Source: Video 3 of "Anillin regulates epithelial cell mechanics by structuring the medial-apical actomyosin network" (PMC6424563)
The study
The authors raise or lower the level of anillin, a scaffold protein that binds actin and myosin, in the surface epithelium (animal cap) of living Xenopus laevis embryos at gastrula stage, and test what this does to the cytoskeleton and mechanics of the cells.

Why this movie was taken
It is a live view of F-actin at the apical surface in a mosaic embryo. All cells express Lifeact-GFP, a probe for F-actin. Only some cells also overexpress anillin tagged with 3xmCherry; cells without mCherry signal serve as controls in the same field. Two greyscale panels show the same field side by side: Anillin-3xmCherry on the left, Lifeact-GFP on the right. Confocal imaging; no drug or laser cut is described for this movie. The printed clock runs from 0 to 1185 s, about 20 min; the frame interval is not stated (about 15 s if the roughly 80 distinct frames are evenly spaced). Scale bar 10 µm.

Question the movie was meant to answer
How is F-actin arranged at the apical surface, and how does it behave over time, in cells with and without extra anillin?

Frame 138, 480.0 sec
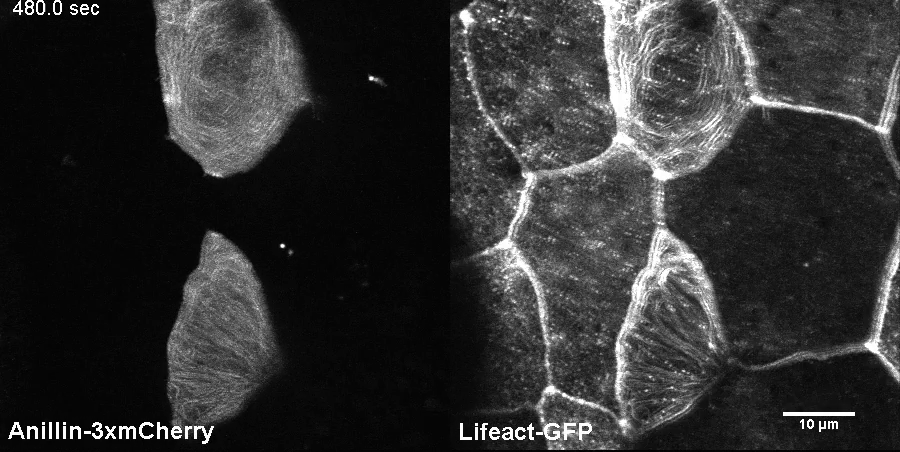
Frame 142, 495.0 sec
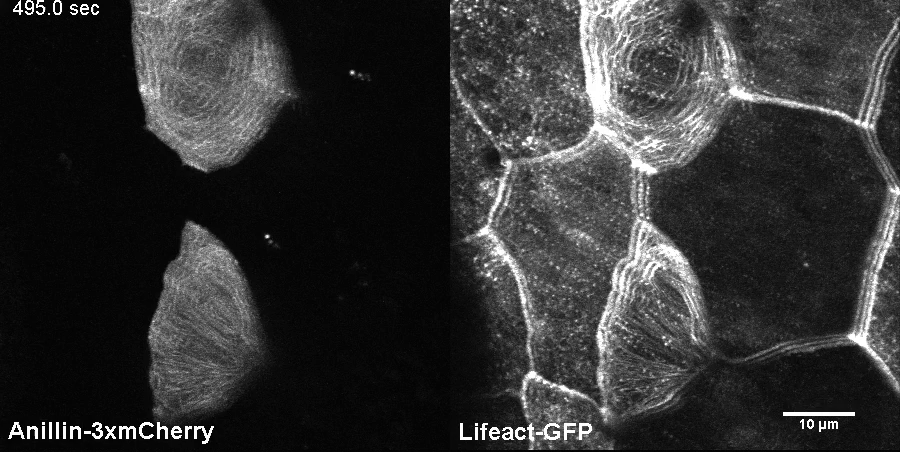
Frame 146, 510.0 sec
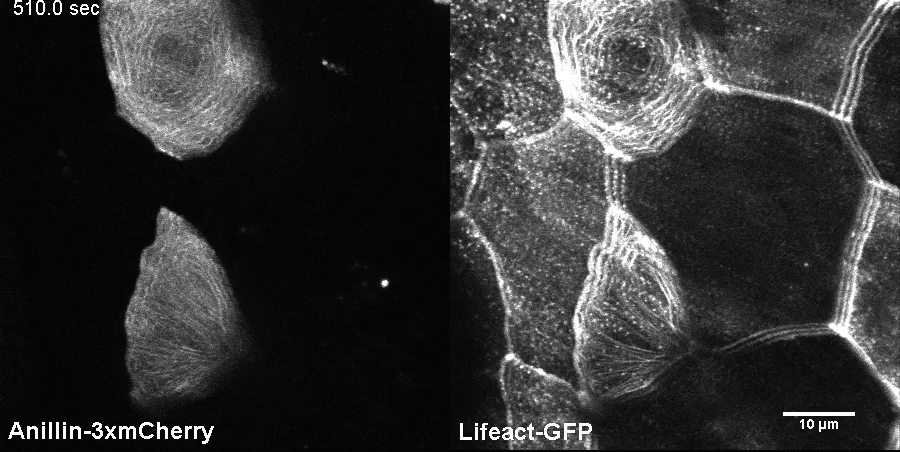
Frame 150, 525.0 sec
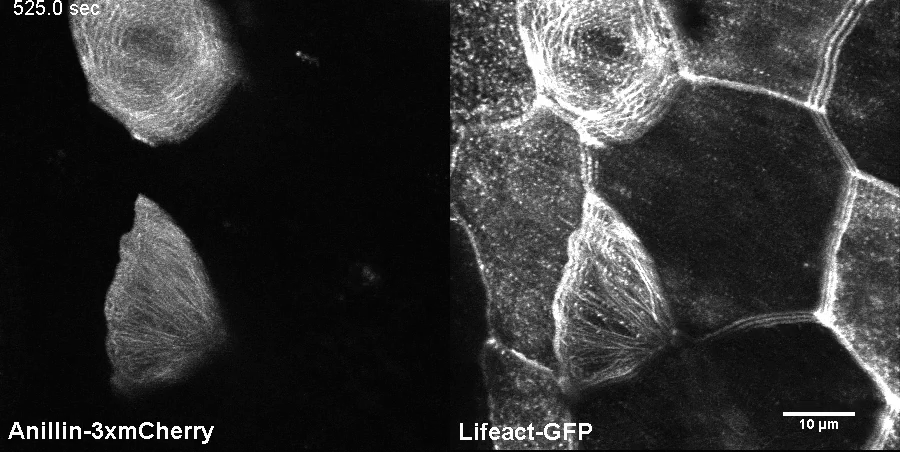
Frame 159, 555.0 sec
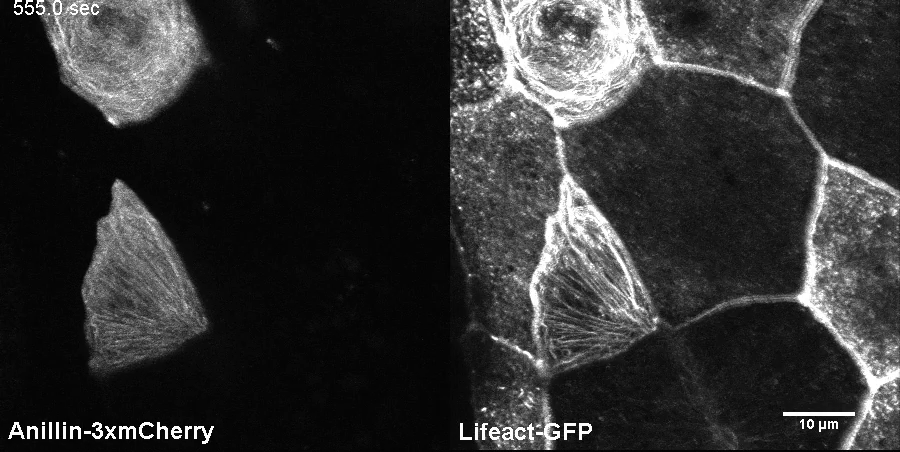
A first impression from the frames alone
A new boundary appears inside a control neighbour: possible cytokinesis at the fan vertex. Seen: early on, the region beyond the fan vertex looks like one dark control cell under a nearly straight control-control junction. The vertex dims from about 450 s. A faint pair of F-actin lines starts at that vertex by about 540-570 s, then becomes a broad persistent band. The adjoining junction changes from straight to wavy to strongly arched, and one side of the band takes on a rounded outline. Faint Anillin-3xmCherry extends into the start of the band from about 735 s. Established: in dividing epithelial cells the furrow pulls on attached neighbours, and the two daughters then build a new interface. Inference: the neighbour may be dividing, with its furrow drawing the fan vertex below focus and the anillin cell's wall inward. One event would then explain the dimming, the double line, the arching and the spindle-to-dome change. A tilted pre-existing wall or fold revealed by drift is the main rival, because the cell is only partly in view.

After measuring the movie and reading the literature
A control cell divides beside an anillin-rich cell
The new line at the corner of one anillin-rich cell is almost certainly its normal neighbour dividing beside it, as the authors already say in their own movie legend.

The first reader saw a new boundary grow inside a control cell, from the corner where the fibres of an anillin-overexpressing cell converge, and guessed that the control cell was dividing. Both hold for this one event, with a caution: there is no chromatin, spindle or membrane marker and no z-stack, and half of the cell is out of frame, so division is inferred from shape and actin.

For 400 s the control cell beside that corner is a smooth, dim surface with no line in the visible part. At about 435 s the corner dims and a cloud of F-actin appears. Strands follow at 540-570 s and a compact, brightening band from 600-660 s. The band-to-flank ratio rises from 0.82 (SD 0.13, 0-390 s) to 1.88 at 720 s, with a dip to 0.82 at 555 s. The adjoining junction arches from under 1 µm to 3.7 µm by 870 s. A thin anillin-positive sheet enters the start of the band, clear by 720 s in the pictures, though line samples were patchy.

The field drifts about 100 pixels at 480-570 s, and junctions are doubled by motion at 480-540 s. Those doubled lines are artefact; the band remains in sharp frames.

Video 7 gives a positive control: 2 whole divisions with the same haze, indented junctions, rounded daughters and bright interface. They run faster by that movie's printed clock, which I cannot explain. Rounding alone is weak evidence, since an arched cell occurs without a recognised division in Video 6.

Whether the furrow's pull orients the anillin cell's fibres is less certain. Alignment to the furrow vertex rises from 0.37-0.58 to 0.84 at 540 s, but falls to 0.52 by 720 s while the band brightens, and alignment to the top vertex rises too, to 0.76. The cell also changes shape from spindle to triangle over this time, which could move both measures. Cause is untested, in one event.

The source paper already reports this. Its Video 3 legend points to a dividing cell in the lower right that forms a contractile ring and pulls on the anillin cell, so that its fibres orient to the pulling force. Figure 2B shows this field before the event; Figures 5, 6, 7 and 9 do not show it. Other work in Xenopus, opened (PMC5361196) or known through others, covers ring forces on junctions. What is left is timing and detail, so interest is low.

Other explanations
(a) Tilted pre-existing wall or fold exposed by drift and refocus (about 0.04). FOR: about 100 px drift and focus change at 480-570 s; most of the wall lay out of frame before. AGAINST: the area next to the vertex was in view without a line at 0-405 s; haze starts at about 435 s, before most drift; the band brightens after the drift.
(b) Motion artefact (under 0.01): explains the doubled junctions at 480-540 s, not a band that persists in sharp frames.
(c) The anillin cell's own contraction pulls the corner (about 0.01 as sole cause of the band; about 0.3-0.4 as a contributor to the fan). FOR: alignment rises at 420 s, not later than the first haze at 435 s, and also rises towards the top vertex. AGAINST: it does not build a wall across the neighbour.
(d) Intercalation or emergence of another cell (under 0.01): no new apical surface seen.
Note: a rounded outline alone is weak evidence; an oval, strongly arched cell is present from the start in the knockdown panel of Video 6 without a recognised division.

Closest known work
Nearest, opened: PMC6424563, the source itself: same movie, same event, same conclusion. Left over: timing, numbers, the anillin-positive tail, and the alignment towards a second vertex.
PMC5361196 (opened): Xenopus epithelium; the ring deforms junctions and makes new membrane between daughters and neighbours, but measured cadherin tension did not change; neighbour fibres not covered in the passages read.
PMC6259594 (review, opened): summarises neighbour responses to cytokinesis, including Drosophila myosin accumulation in neighbours.
PMC5884674 (Higashi 2016; not openable; known): ring raises tension on junctions in Xenopus.
PMC6143170 (Pinheiro 2017; not openable; known only).

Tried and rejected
A first band measure (local peak over close flanks) was noisy, baseline up to about 1.3, and was replaced by fixed sectors. Arch tracing failed at 540, 690 and from 960 s. Alignment after about 760 s was dropped because the automatic tip slid along the wall. Line sampling of the mCherry veil missed it at 765 s. A vertex-specificity test of the fan was added: it holds against the lower-left vertex but not against the top vertex after about 600 s. Scan-motion doubling and a pre-existing wall were tested as above. Literature searches for a neighbour's actin fibres orienting to a furrow gave only the source paper as a direct match.

